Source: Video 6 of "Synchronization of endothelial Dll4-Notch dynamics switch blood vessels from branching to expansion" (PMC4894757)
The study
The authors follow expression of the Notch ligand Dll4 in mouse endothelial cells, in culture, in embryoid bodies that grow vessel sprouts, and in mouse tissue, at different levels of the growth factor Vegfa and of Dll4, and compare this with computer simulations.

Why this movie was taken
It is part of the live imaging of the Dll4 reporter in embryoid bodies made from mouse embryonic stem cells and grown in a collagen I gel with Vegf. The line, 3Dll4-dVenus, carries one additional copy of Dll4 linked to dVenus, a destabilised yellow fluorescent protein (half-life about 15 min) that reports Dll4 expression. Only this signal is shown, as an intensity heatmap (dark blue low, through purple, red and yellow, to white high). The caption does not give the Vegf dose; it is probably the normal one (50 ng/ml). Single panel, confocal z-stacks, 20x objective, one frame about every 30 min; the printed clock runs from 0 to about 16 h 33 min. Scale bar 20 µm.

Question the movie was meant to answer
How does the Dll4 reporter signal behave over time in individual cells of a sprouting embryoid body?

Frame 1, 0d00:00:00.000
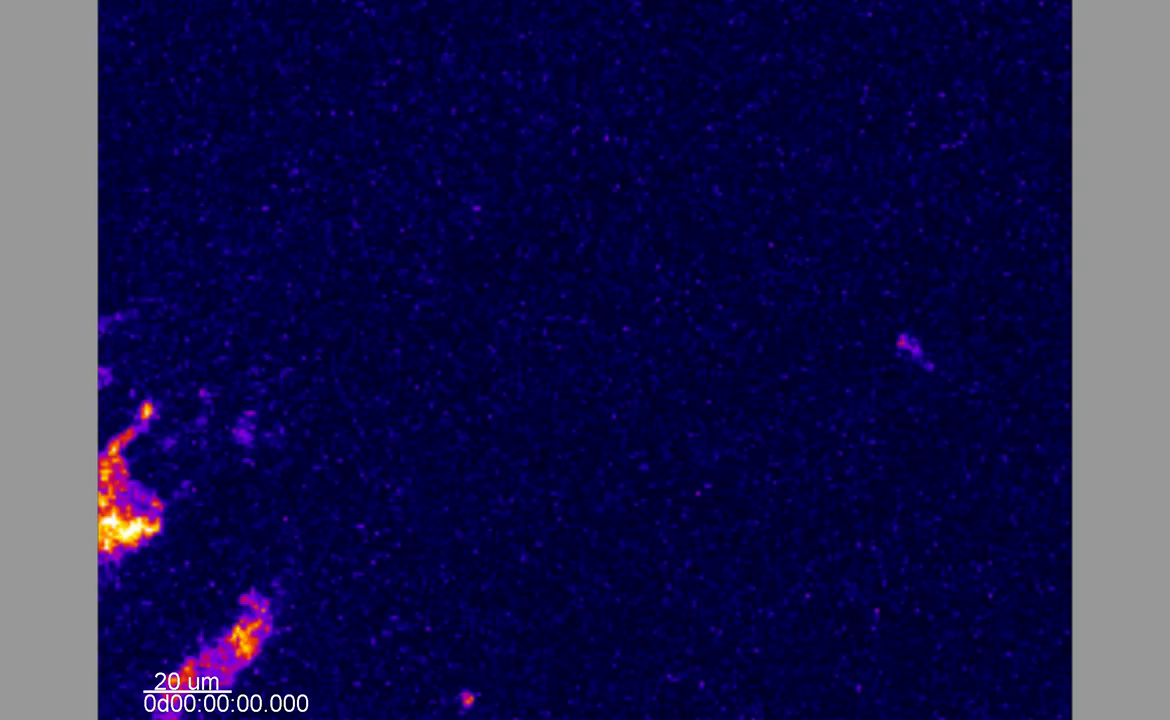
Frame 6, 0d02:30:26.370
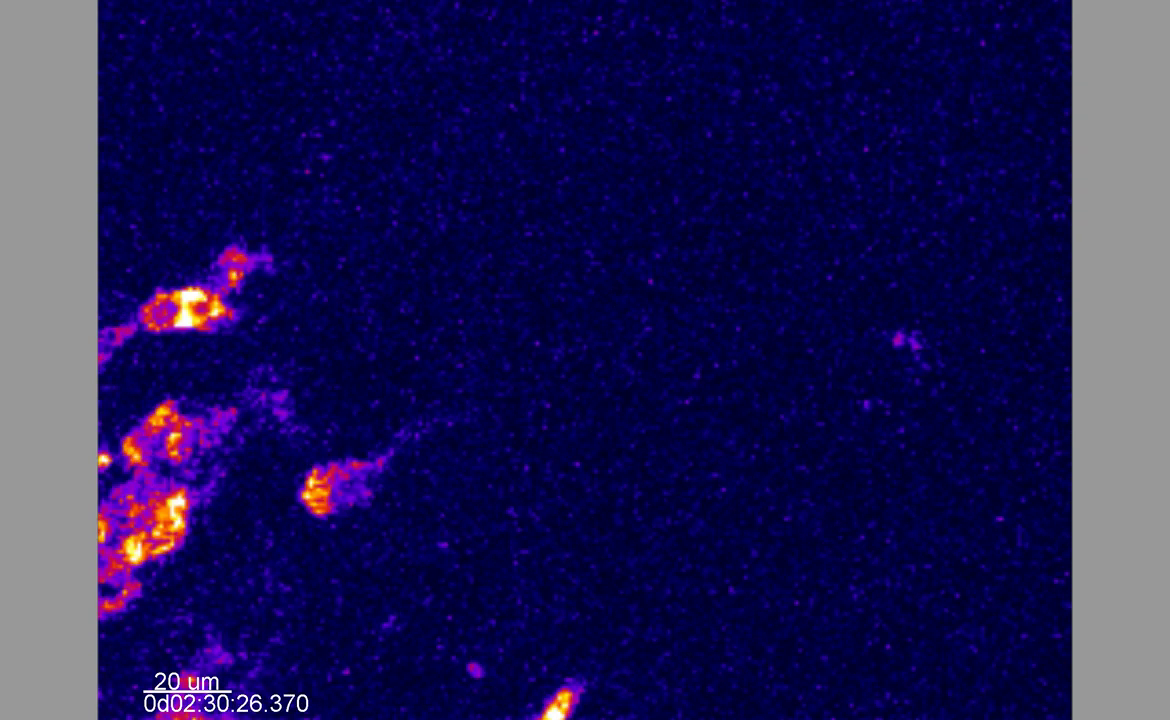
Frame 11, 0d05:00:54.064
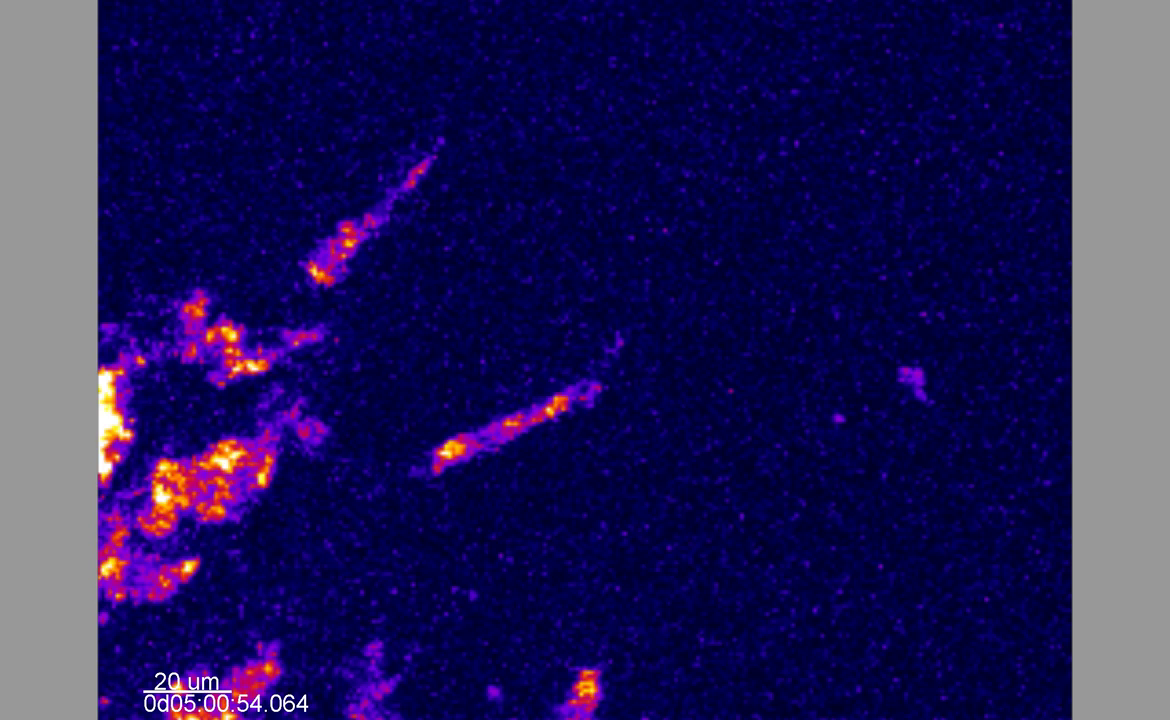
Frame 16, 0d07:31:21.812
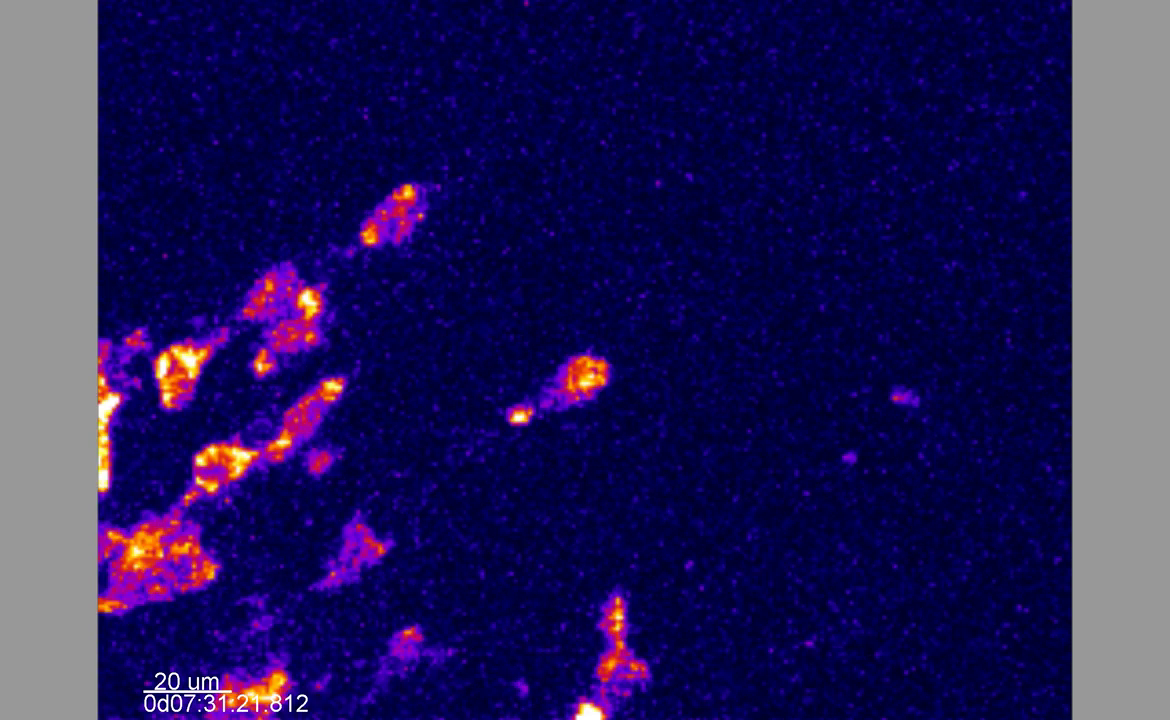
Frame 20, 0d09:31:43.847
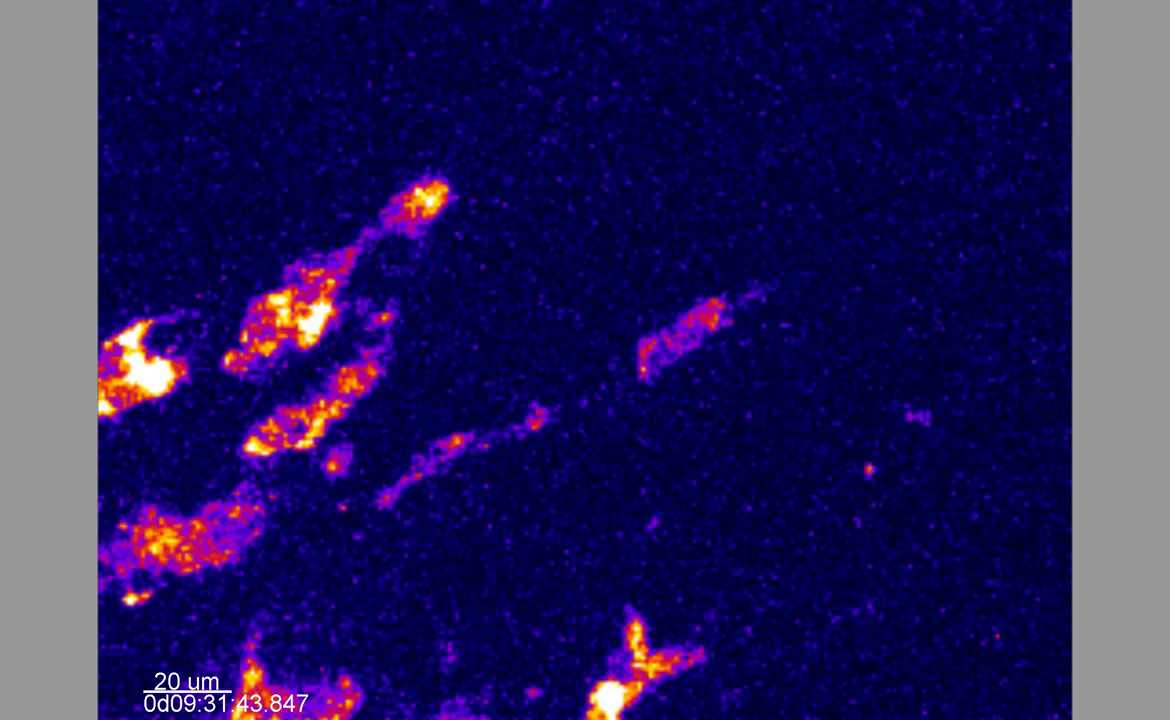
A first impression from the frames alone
An isolated leader goes through one slow rise and fall of Dll4 reporter, tracking its extension and retreat. Seen, with summed-signal values from the notes: signal rises by about 60% from 2:00 to 5:30 while the cell elongates, then falls by about 45% by 10:01, mostly after the retreat and rounding at 7:31. Known: dVenus lasts about 15 min, so the trace follows expression over this time. Inference: a Dll4 pulse may run without a visible signalling neighbour, either autonomously or driven by adhesion, stretch or local Vegf. The fall coming after the collapse suggests a mechanical or adhesive link. Depth change and unlabelled contacts are alternatives.

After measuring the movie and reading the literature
Breakaway vessel cell's Dll4 signal rises, then falls
In one vessel cell crawling ahead of its sprout, total Dll4 reporter light rose by 70% and then halved over eight hours, but its link to the cell's stretching fails the tests, and the paper already plots this cell, showing several shorter peaks rather than one wave.

The suggested cause comes out badly, so that first. The link between Dll4 signal and stretching fails in the leader cell and in 0 of 2 other movies is it consistent. The tests that could settle it (a constitutive marker, a membrane label, the z-stack, inhibitors) cannot be run on this film.

What is seen: in 1 of 1 leader cell, the whole-cell sum of the short-lived Dll4 reporter rises from 198 at 2:00 to 336 at 5:30 and falls to 170 at 10:01, whatever the mask. Background was stable and a debris spot did not follow it. The change is smoother than chance order allows (p=0.0004). But mean intensity and the brightest 10-um disc show no significant slow wave (p=0.11 and 0.24); they peak at 2:30 and 7:31.

Sum and length correlate (rho 0.69), yet their step changes do not (-0.16), removing a slow trend leaves -0.26, and 3 of 17 circular positions do as well. The fall starts at greatest length; 72% of it follows rounding, which does favour a link. Video 11 gives +0.75 in one stretch and -0.80 in another; Video 10 gives 0.01.

Isolation is partial. Labelled neighbours lay 3-10 um away in 5 of 17 frames, during half the rise, and 14-45 um in the rest. Cells low in Dll4 are invisible, so contact is untested.

The paper already uses this cell. Figure 4-figure supplement 1 plots it as Cell 1, and the text cites Video 6 for rise and fall in individual cells. Its curve has several peaks. A 10-um disc on the cell reproduces it (rho 0.83; step changes 0.98; best of 21 shifted controls 0.27), and the same disc reproduces Cell 2 (rho 0.88, 8 frames). The whole-cell sum agrees less in both. Methods describe 10-um spheres for sprouts but not how these cells were measured. Both curves fall when the cell is longer, so compactness may contribute; but my disc is only weakly tied to Cell 1's length (-0.26, p=0.26), so the share due to shape is open.

My account is an ordinary Dll4 fluctuation spanning one elongation cycle (about 65%), then projection or depth (about 20%), mechanical drive (8%) and a neighbour-free pulse (7%). Of papers opened, the source is nearest; others link mechanics or adhesion to Dll4 without live single cells. What remains new is a measurement caution from 2 cells in 1 movie.

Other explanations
1. Projection, depth or unmixing effect, about 20%. For: a flat rendering of a 40-60 slice stack, projection type not stated; area rose 20% during the rise. Against: mean rose 42%, and after 7:31 mean fell from 75 to 43 at constant area. Depth cannot be tested.
2. Mechanical or adhesive drive, about 8%. For: slow-trend rho 0.69; 72% of the fall follows rounding. Against: step, detrended and shift tests fail; sign reverses in Video 11; none in Video 10; cell 2 seeds rho 0.07.
3. Cell-autonomous pulse without neighbours, about 7%. For: gap 14-45 um in 12 of 17 frames. Against: 5 of 17 frames within about 10 um, during the rise; Dll4-low cells and thin processes are invisible.

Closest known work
Nearest, opened: PMC4894757 (source). Same cell, rise and fall of the Dll4 reporter; differs in several peaks and no shape measure. What is left as new: only that whole-cell sum and the published curve disagree, and that a 10-um disc reproduces the curve.
PMC11455968 (passages opened): model stating nuclear YAP/TAZ lowers Dll4; mechanics to Dll4, no live single-cell trace.
PMC8909174 (passages opened): DLL4 measured after integrin depletion; cites Stenzel 2011 (title only seen); not live.
PMC5110996 (opened, searched terms gave no match; abstract only): MEF2 and VEGFA-driven sprouting genes.
PMC7934951 (abstract only): filopodia speed tip selection.

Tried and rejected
First neighbour-gap and first debris tracks were invalid, replaced in a check. Tracks of upper, bottom-pair, late-leader and right-sheet cells merged or failed, not used. Cell 2 in frames 14-15 may be another cell; only frames 16-23 used in a check. Video 10 and 11 windows were picked after seeing tracks, a unit may hold more than one cell, and their colour inversion (Fire table) has a larger residual. Published values were read from the plot by eye. A disc effect explained by length alone was not upheld (rho -0.26).

